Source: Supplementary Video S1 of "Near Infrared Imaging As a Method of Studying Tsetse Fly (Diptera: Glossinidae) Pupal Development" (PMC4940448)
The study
The authors test near infrared photography and time-lapse video as a way to follow development inside the intact puparium of living tsetse flies (Glossina palpalis gambiensis, laboratory colony, kept at 24 °C), partly with the aim of sorting the sexes before emergence.

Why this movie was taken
It is the long time-lapse record of the ventral side of four untreated puparia, two male and two female, arranged two by two; the frames do not say which is which. There is no stain or fluorescent marker: the grey image is 850 nm LED light recorded by a Dino-Lite USB camera without an infrared-blocking filter. Recording began when the puparia were about 2 h old, with one photo every 5 min 36 s; the file may not keep every photo. Brightness was equalised over time to reduce flicker, so small overall grey-level shifts should be read with care. The printed clock runs from day 1, hour 1 to day 31, hour 743. Scale bar 5 mm.

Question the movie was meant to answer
What can be seen of the living insect through the puparium wall over time, when does its appearance change and where, and do the four individuals differ in timing?

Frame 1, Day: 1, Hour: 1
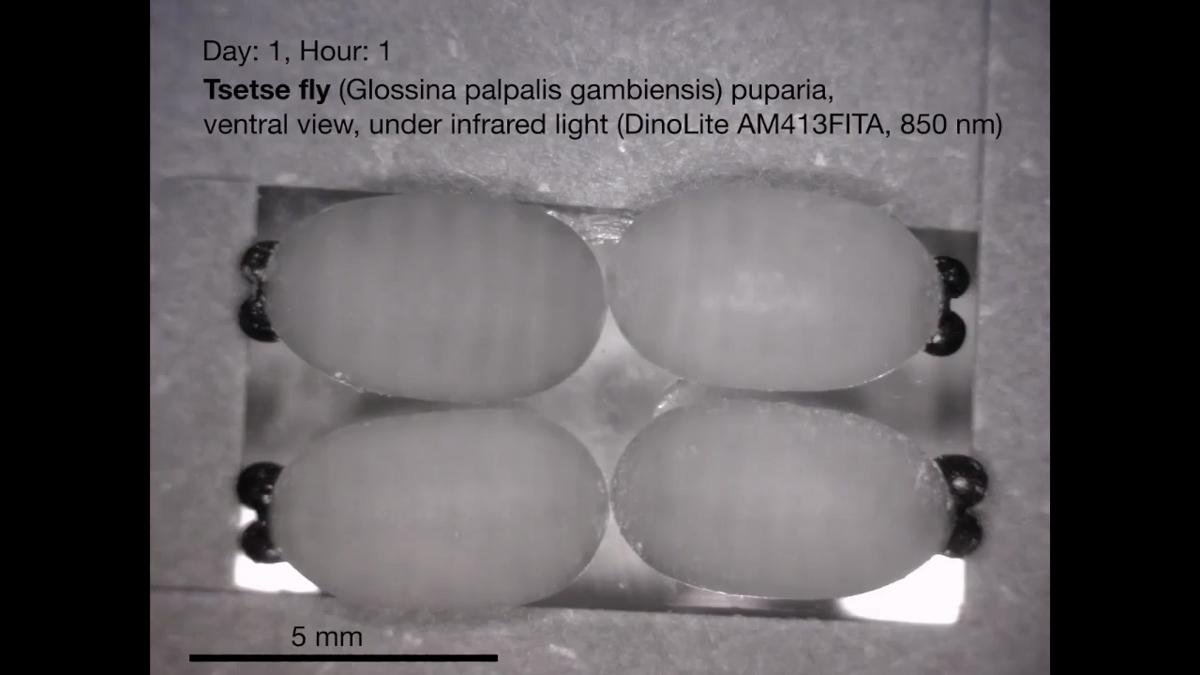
Each of these four tsetse is enclosed in its own last larval skin, which has contracted into a barrel and is tanning into a rigid puparium. In tsetse, the mother nourishes a single larva in her uterus with milk-gland secretion and deposits it fully grown, so everything needed to build the adult is already inside, much of it in fat body. The paired black knobs at the outer ends are the posterior polypneustic lobes, which carry the respiratory openings. They are already so heavily sclerotised and pigmented that they absorb even 850 nm light, and they place the four heads toward the centre.

At about 2 h after pupariation, the insect within is still larval in organisation. From other work, it should next separate from the larval cuticle, become a pupa, evert its head and build a pharate adult. Tanned cuticle blocks visible light far more than near infrared, so the experiment asks when adult pigmentation shows through the wall, where it starts, and whether males and females differ in timing.

For now, all four bodies are pale and almost uniform, with only faint transverse bands, probably larval segmentation or muscle. Scattering by fat body and other soft tissue would explain this; no eyes, legs, wings or bristles are visible.

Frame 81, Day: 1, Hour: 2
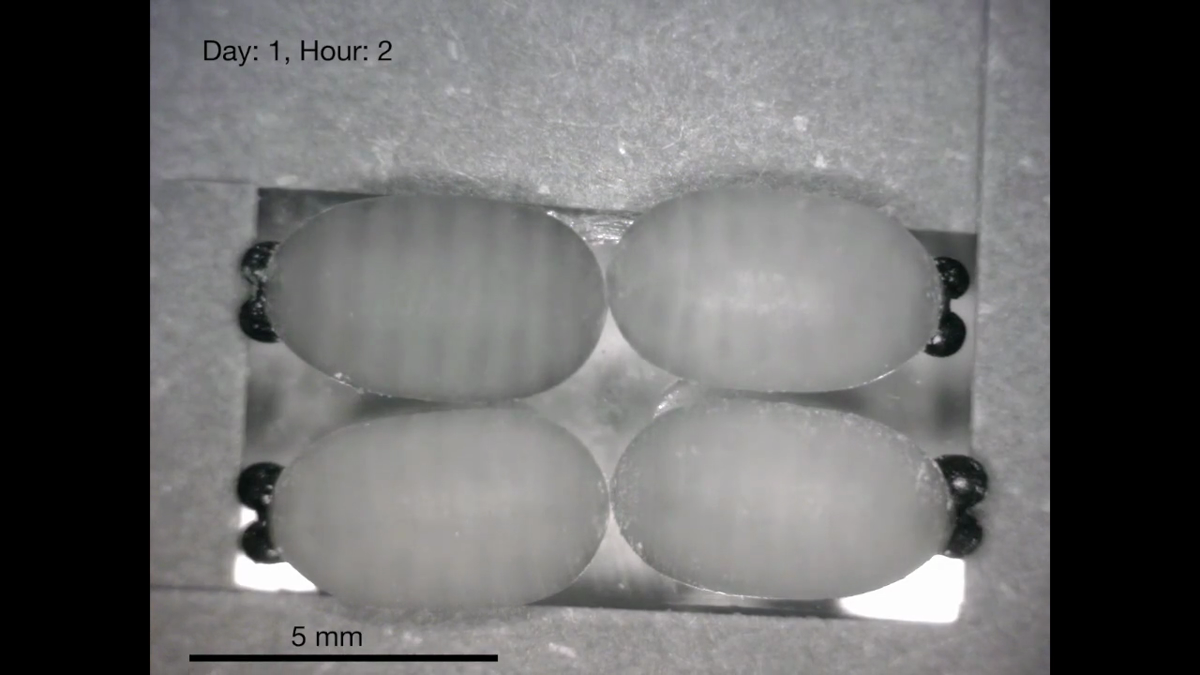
The insects are still hardening their cases, and the larval body inside shows no reorganisation that infrared can pick up. All four barrels keep their outline and position, so contraction into the puparium is essentially finished and the shape is now being fixed. In other flies, this happens as quinones cross-link the cuticle proteins.

The change is in the individual that was already slightly darker and more banded. Its wall loses about a tenth of its brightness relative to the card and its transverse bands stand out more, while the individual head-to-head with it darkens about half as much. The other two barely change, so exposure alone cannot explain this. Advancing tanning could do it, with the first animal slightly ahead, as could larval muscle or fat body pulling away from the wall segment by segment. One hour is too short to read this as a sex difference.

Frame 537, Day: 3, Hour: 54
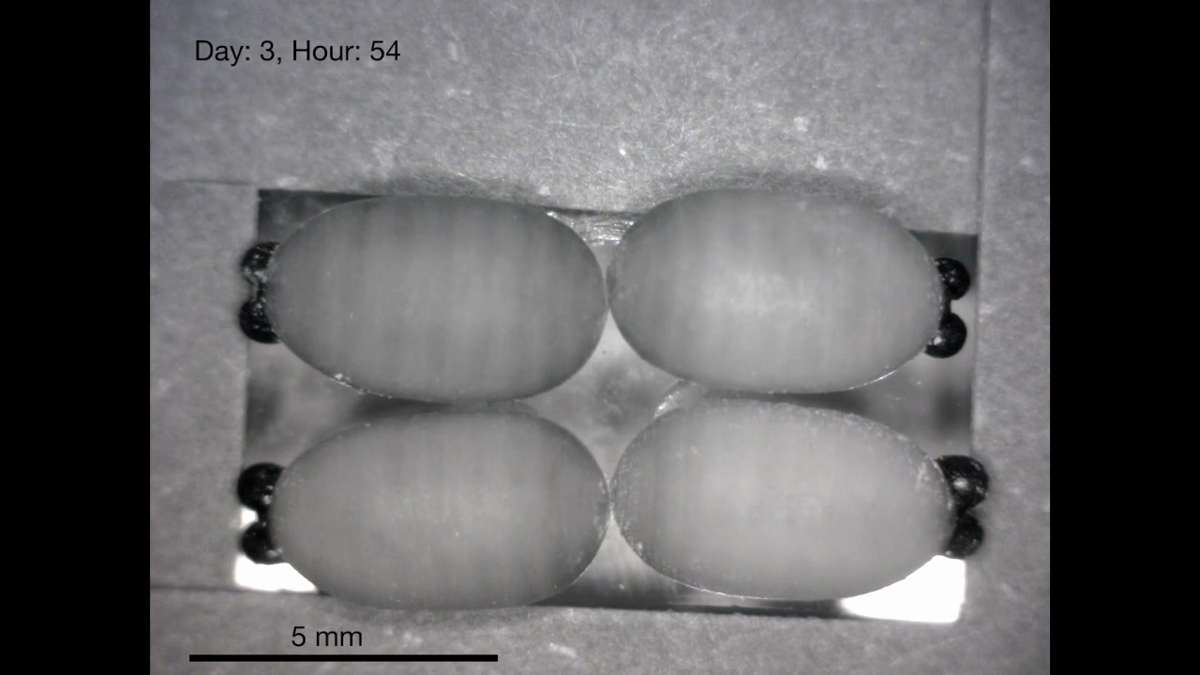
Three of the puparial walls finish an early darkening within hours and then hold nearly steady, while the insects inside show no adult structure yet. The animal lying alongside the early dark one is pale and almost smooth at hour 2, but by hour 6 it is greyer and banded like its neighbour. The one head-to-head with the first animal darkens by a similar fraction, so these three each lose about 15 to 18% of their brightness relative to the card, within an hour or two of one another. The fourth loses only about 3% and stays palest, so it differs in how far its wall darkens. This fits tanning that ran slightly ahead in the first animal.

From then to hour 54 the bodies drift slightly paler and the bands look softer in the first two animals, perhaps because larval tissue is loosening from the wall, though flicker could contribute. In tsetse, larval–pupal separation and head eversion occur over the first few days, but unpigmented tissues would give little contrast here, so neither can be timed. No sex difference can be assigned.

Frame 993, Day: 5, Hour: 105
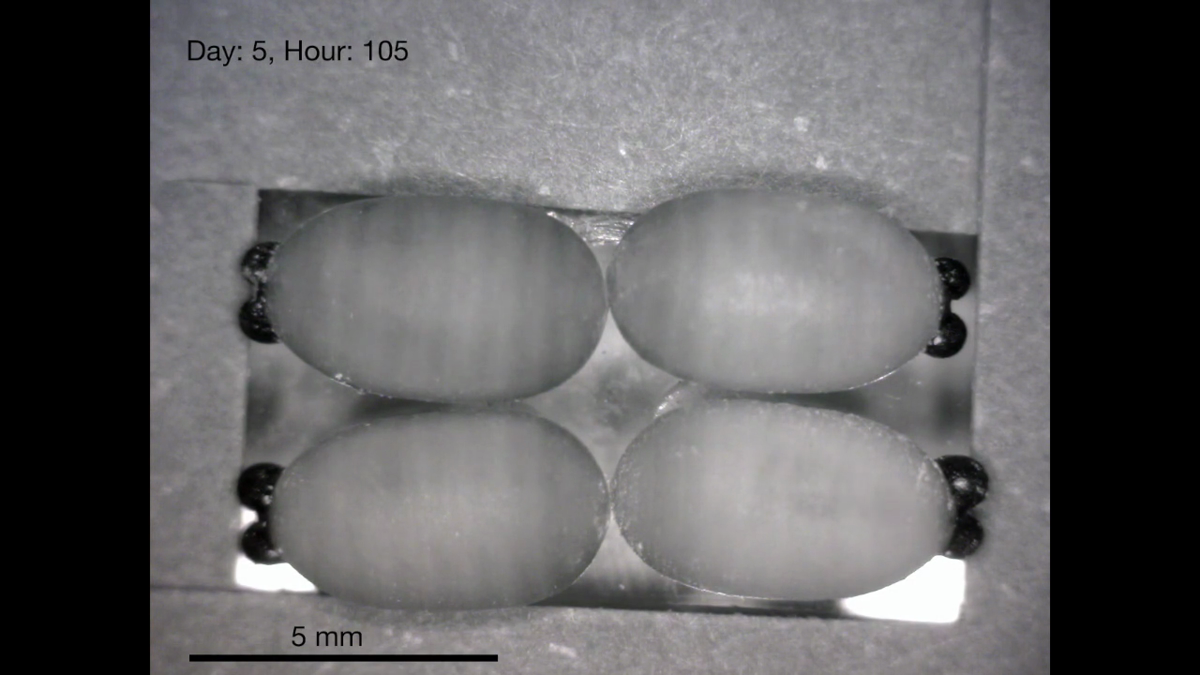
All four animals begin to reorganise inside: each gains a diffuse grey patch in its rear half, while no adult structure shows. The fourth, palest animal leads. Its patch is visible near the tail by about hour 77, spreads forward, and lies just behind mid-body by hours 88 to 105. The early dark animal and the one beside it gain fainter patches from about hour 85, some 5 to 7% darker than before by hour 105, and the remaining animal has the weakest, a streak along its rear flank.

Their confinement to one region, slow growth and repetition in every body argue against flicker or wall tanning. An internal gas bubble is the best explanation: in other higher flies, one expands over the first days within the dying larval tissues of the abdomen, and in tsetse its volume nearly equals the water lost (PMC5412940, PMC5319339). Gas would return less scattered light than packed fat body. Larval gut contents moving remain possible.

The animals differ in timing by less than a day, but sex cannot be assigned. No head or pupal outline is visible.

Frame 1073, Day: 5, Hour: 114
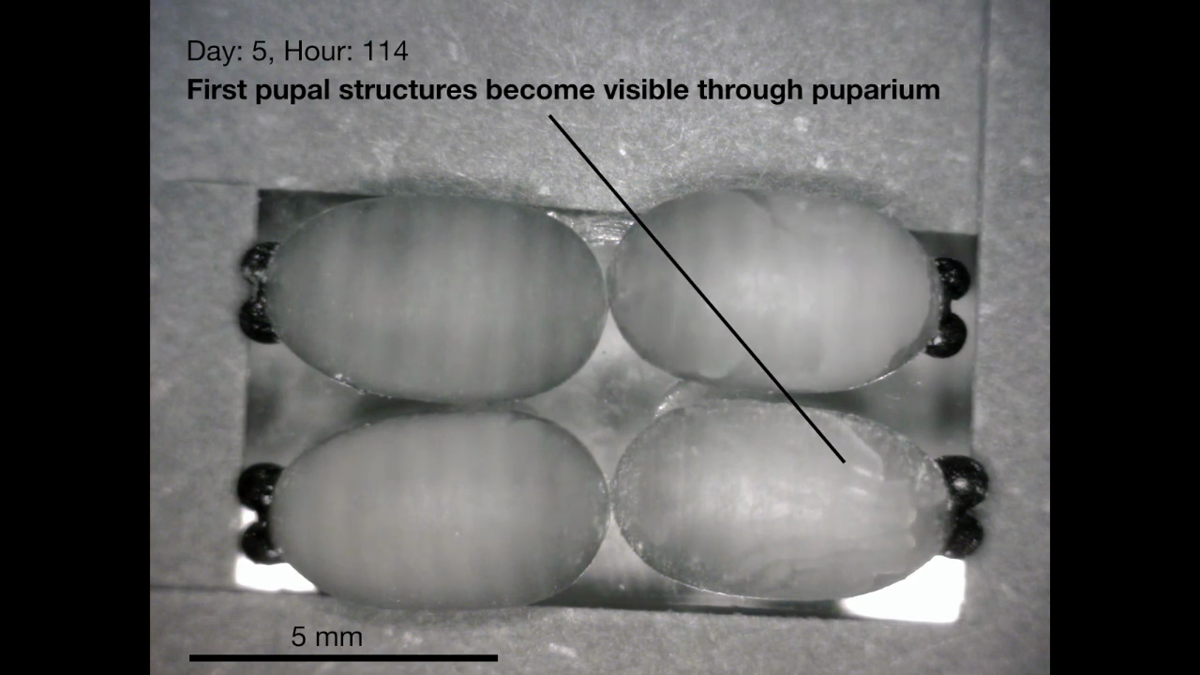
The fourth animal pulls away from its case abruptly, and the insect within gains a body surface of its own. Its grey patch fades within hour 107, and by hour 108 a bright body with a sharp, scalloped edge has withdrawn from the tail end and one flank. By hour 111 it has filled back toward the tail, its rear looks tapered, with folds and pale streaks, and then barely changes. The authors label these the first pupal structures; the streaks may be wrinkled pupal cuticle or shed tracheal lining.

Gas leaving the body and replacing fluid contact under the wall would explain both the vanished patch and the sharp edges. In blow flies, the internal bubble empties to the rear of the case, then moves forward around the pupa and pushes it back, making room for the head to evert; this takes a little over an hour, within the first 10 to 20% of puparial life (PMC5319339). Day 5 of roughly 30 fits well, but no head is visible here.

The animal head-to-head with the early dark one loses its patch and shows similar edges and a tail gap between hours 113 and 114, about six hours later. The other two remain banded, and their patches deepen, so timing differs, but sex cannot be assigned.

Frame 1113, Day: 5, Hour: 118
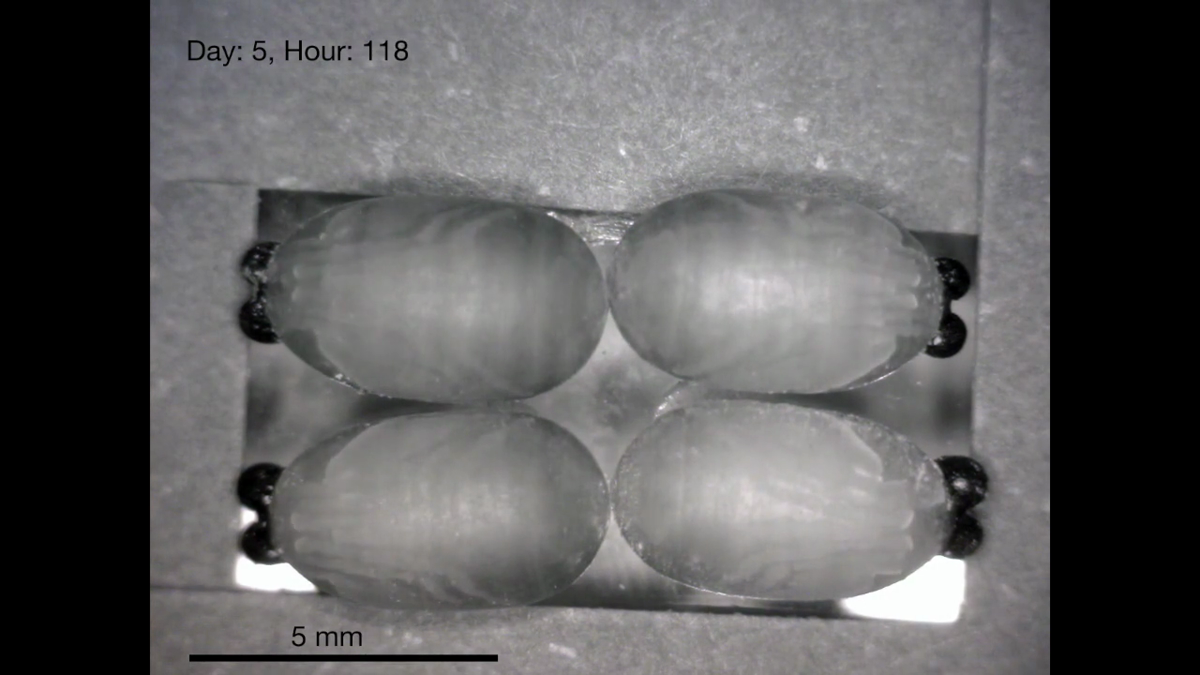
The other three animals now detach from their cases in quick succession, and all four share the same folded, tapered rear. The one head-to-head with the early dark animal finishes first. Within hour 114 its body pulls away at the tail and shows bright streaks well forward of it, then fills back toward the rear by hour 116 and settles. The animal alongside the early dark one shows edges at mid-body in hour 114 and a scalloped tail gap at hour 115. The early dark one is last, with flank edges toward the head at hour 115 and a tail gap at hour 116. The grey patches of both disappear as their edges arrive, which again fits an internal gas bubble emptying. As each settles, oblique stripes fan along its flanks, possibly appendage sheaths now lying outside the body.

The refilling of the tail matches blow flies, where gas moving forward around the pupa pushes it rearward before the head everts (PMC5319339). There the gas gathers first at the tail, whereas in the last two animals here the first edges are at the flanks. With nearly an hour between the views compared, an earlier tail phase could have been missed. No everted head is visible.

Because darker walls reveal these edges too, the lag behind the fourth animal is real, spanning about eight hours. The first to darken detaches last, so early tanning did not predict this step. Sex remains unassigned.

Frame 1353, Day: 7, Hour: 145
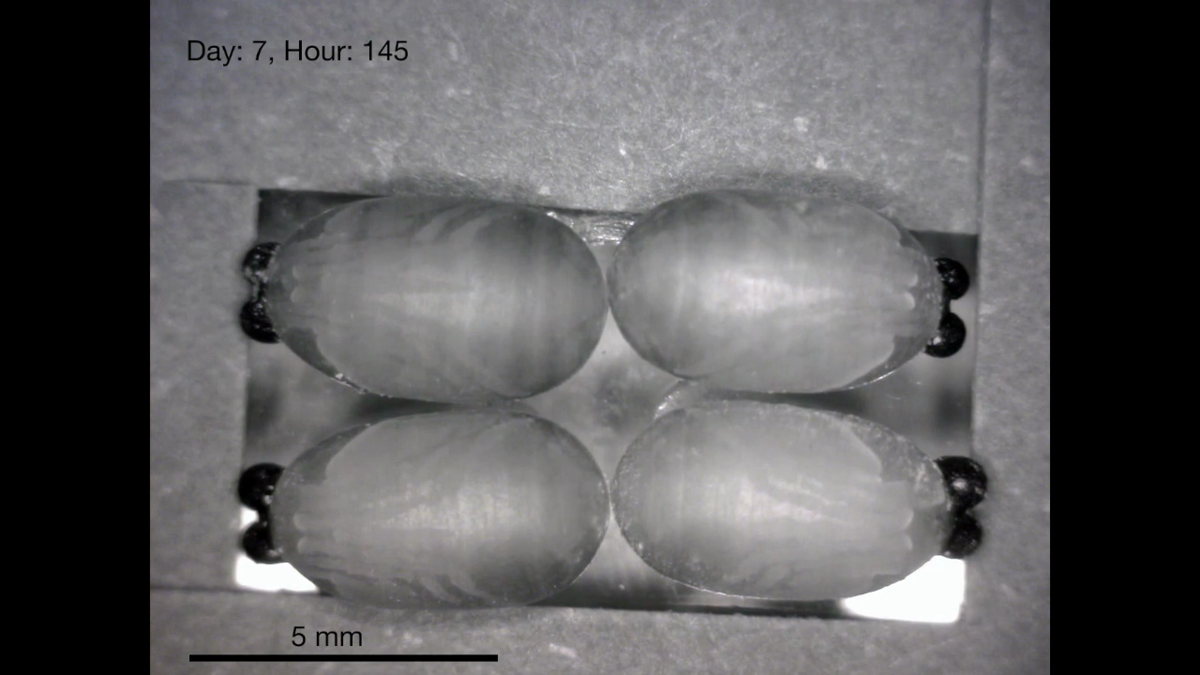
All four insects settle into a quiet phase after the abrupt movements of hours 108 to 118. Their tapered, scalloped rears and the gaps at the tail and flanks stay almost exactly where they were through hour 145. The bodies therefore do not refill the cases, which fits a pupa that has taken its final position, with its cuticle probably firming.

What changes is slow and internal. Along the ventral midline of each animal, a diffuse pale area gradually becomes a brighter zone with more definite, partly wavy or oblique edges, clearest by hour 145; folds along the flank of the early dark animal also sharpen slightly. Fat body gathering beneath the pupal surface could scatter more light there, or leg and wing sheaths pressed against the ventral side could be starting to stand out, but no appendage can be traced.

In other higher flies, adult tissues now replace larval ones. Unpigmented tissue would hide most of that here: no dark eyes or bristles appear, and the eight-hour lag leaves no obvious difference.

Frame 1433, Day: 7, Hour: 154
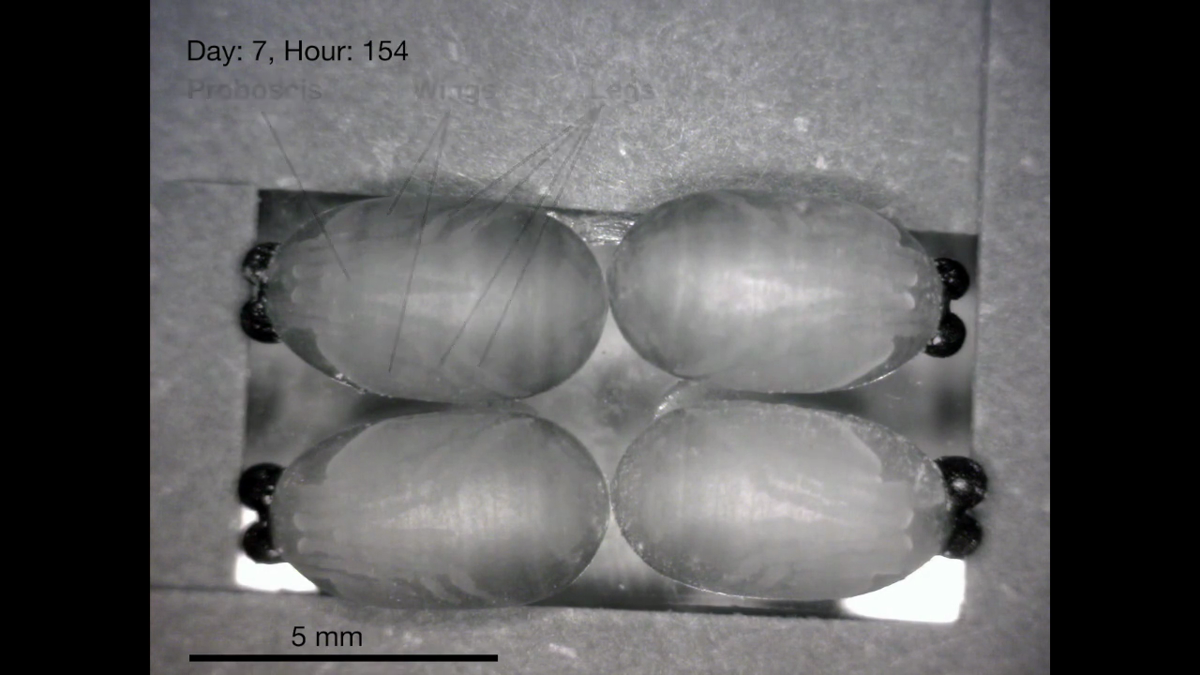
The four insects hold the same form from hour 145 to 154, so this is a stable pupal stage. Their rears, gaps, flank marks and pale midlines do not measurably move.

What becomes clearer is the body plan. On the early dark animal the authors identify a proboscis on the midline toward the rear, wings along both flanks, and legs between the wings and the head end. The oblique flank stripes fit leg and wing sheaths, so my earlier reading of them as "folds" probably needs correcting; the proboscis itself I cannot outline. Similar oblique marks appear on the flanks of the others.

In other higher flies, these appendages grow from imaginal discs and are pushed outward by body pressure around head eversion. If the proboscis identification is right, the head has probably everted already, most likely during the abrupt phase, with the long tsetse mouthparts lying back along the belly. Inside the unpigmented sheaths, adult tissue is presumably differentiating; no sex difference shows.

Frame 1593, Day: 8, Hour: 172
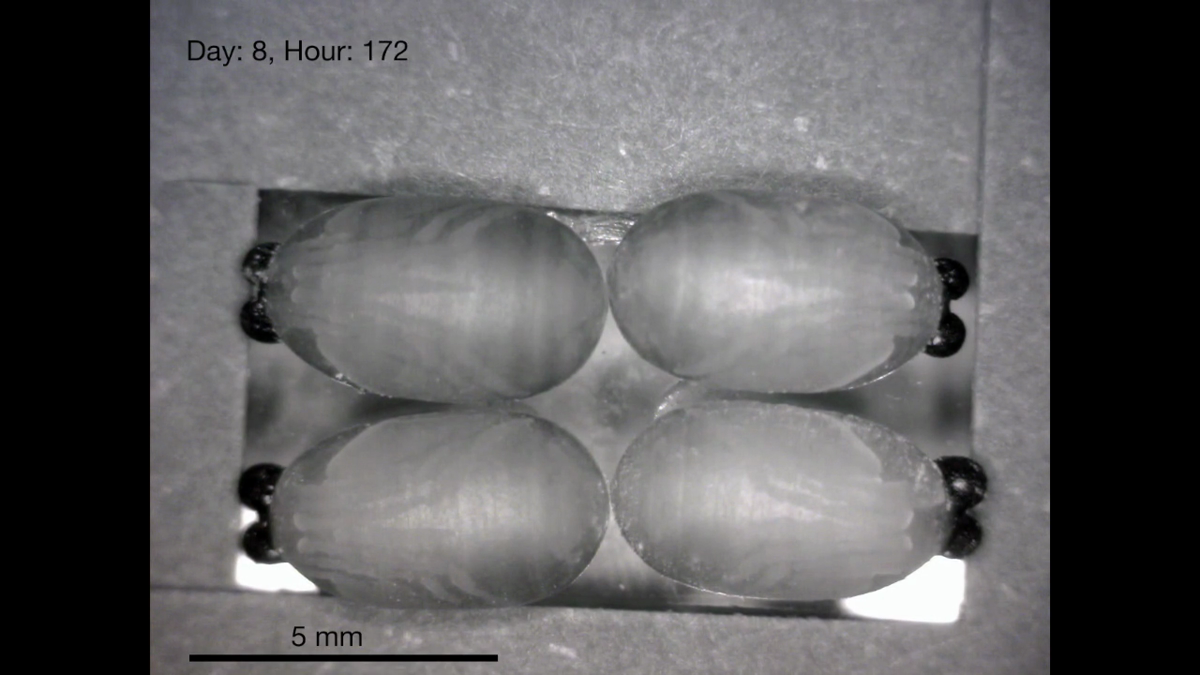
The four insects stay in the same quiet pupal stage from hour 154 to 172, with no visible movement, further withdrawal or darkening. The scalloped rears, the gaps beside them, the pale midlines and the oblique flank stripes of the early dark animal all keep their places for 18 hours. That constancy suggests the stripes are held in a firm pupal cuticle, as leg and wing sheaths would be, rather than being mobile fat body or gut contents.

Stillness outside need not mean inactivity inside. In other higher flies, adult epidermis spreads, flight muscles form and the adult body separates from the pupal cuticle in a comparable phase, but these soft, unpigmented tissues would give little contrast here. The eyes sit at the sides of the head and may also be poorly placed for this ventral view. The lag of about eight hours at detachment leaves no detectable difference now, and nothing separates the sexes.

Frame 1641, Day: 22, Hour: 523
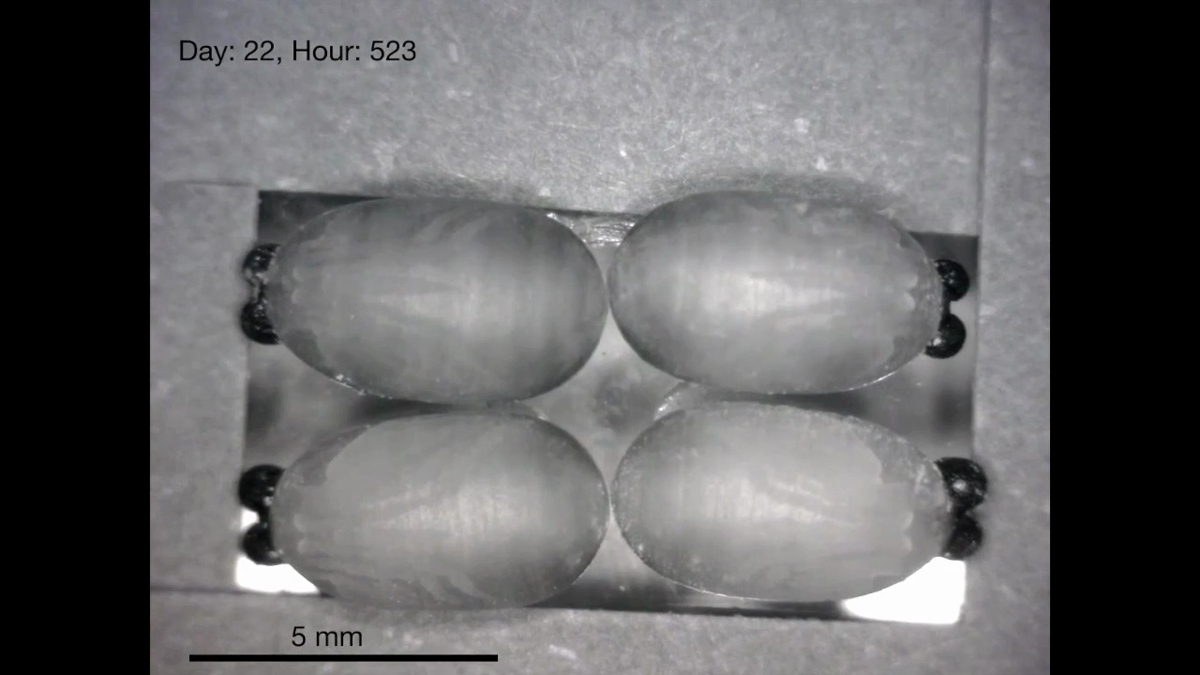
None of the four insects has distinct adult pigment at the start of day 22, but two may just be starting. The movie cuts from hour 174 to hour 522, so what happened over those two weeks, and in what order, was not shown. The scalloped rears and midline marks are almost where they were, which suggests that much of this outline belongs to the pupal cuticle. In other higher flies, that cuticle stays around the adult forming within it.

The early dark animal and the one facing it have rear flanks that are about a tenth darker against the body than before the cut, while the other two have none of this. The early dark animal's stripes toward the head have softened, and its partner's flank gap is less distinct. First wing pigment would explain the greyer flanks; adult tissue filling the sheaths, or changed fluid or gas beneath the case, could also contribute.

In tsetse, adult form is well advanced by now, fuelled largely by maternal lipid. Strongly melanised bristles and wings should absorb near infrared, so more darkening probably lies ahead. Nothing yet assigns sex, although the pairs now differ.

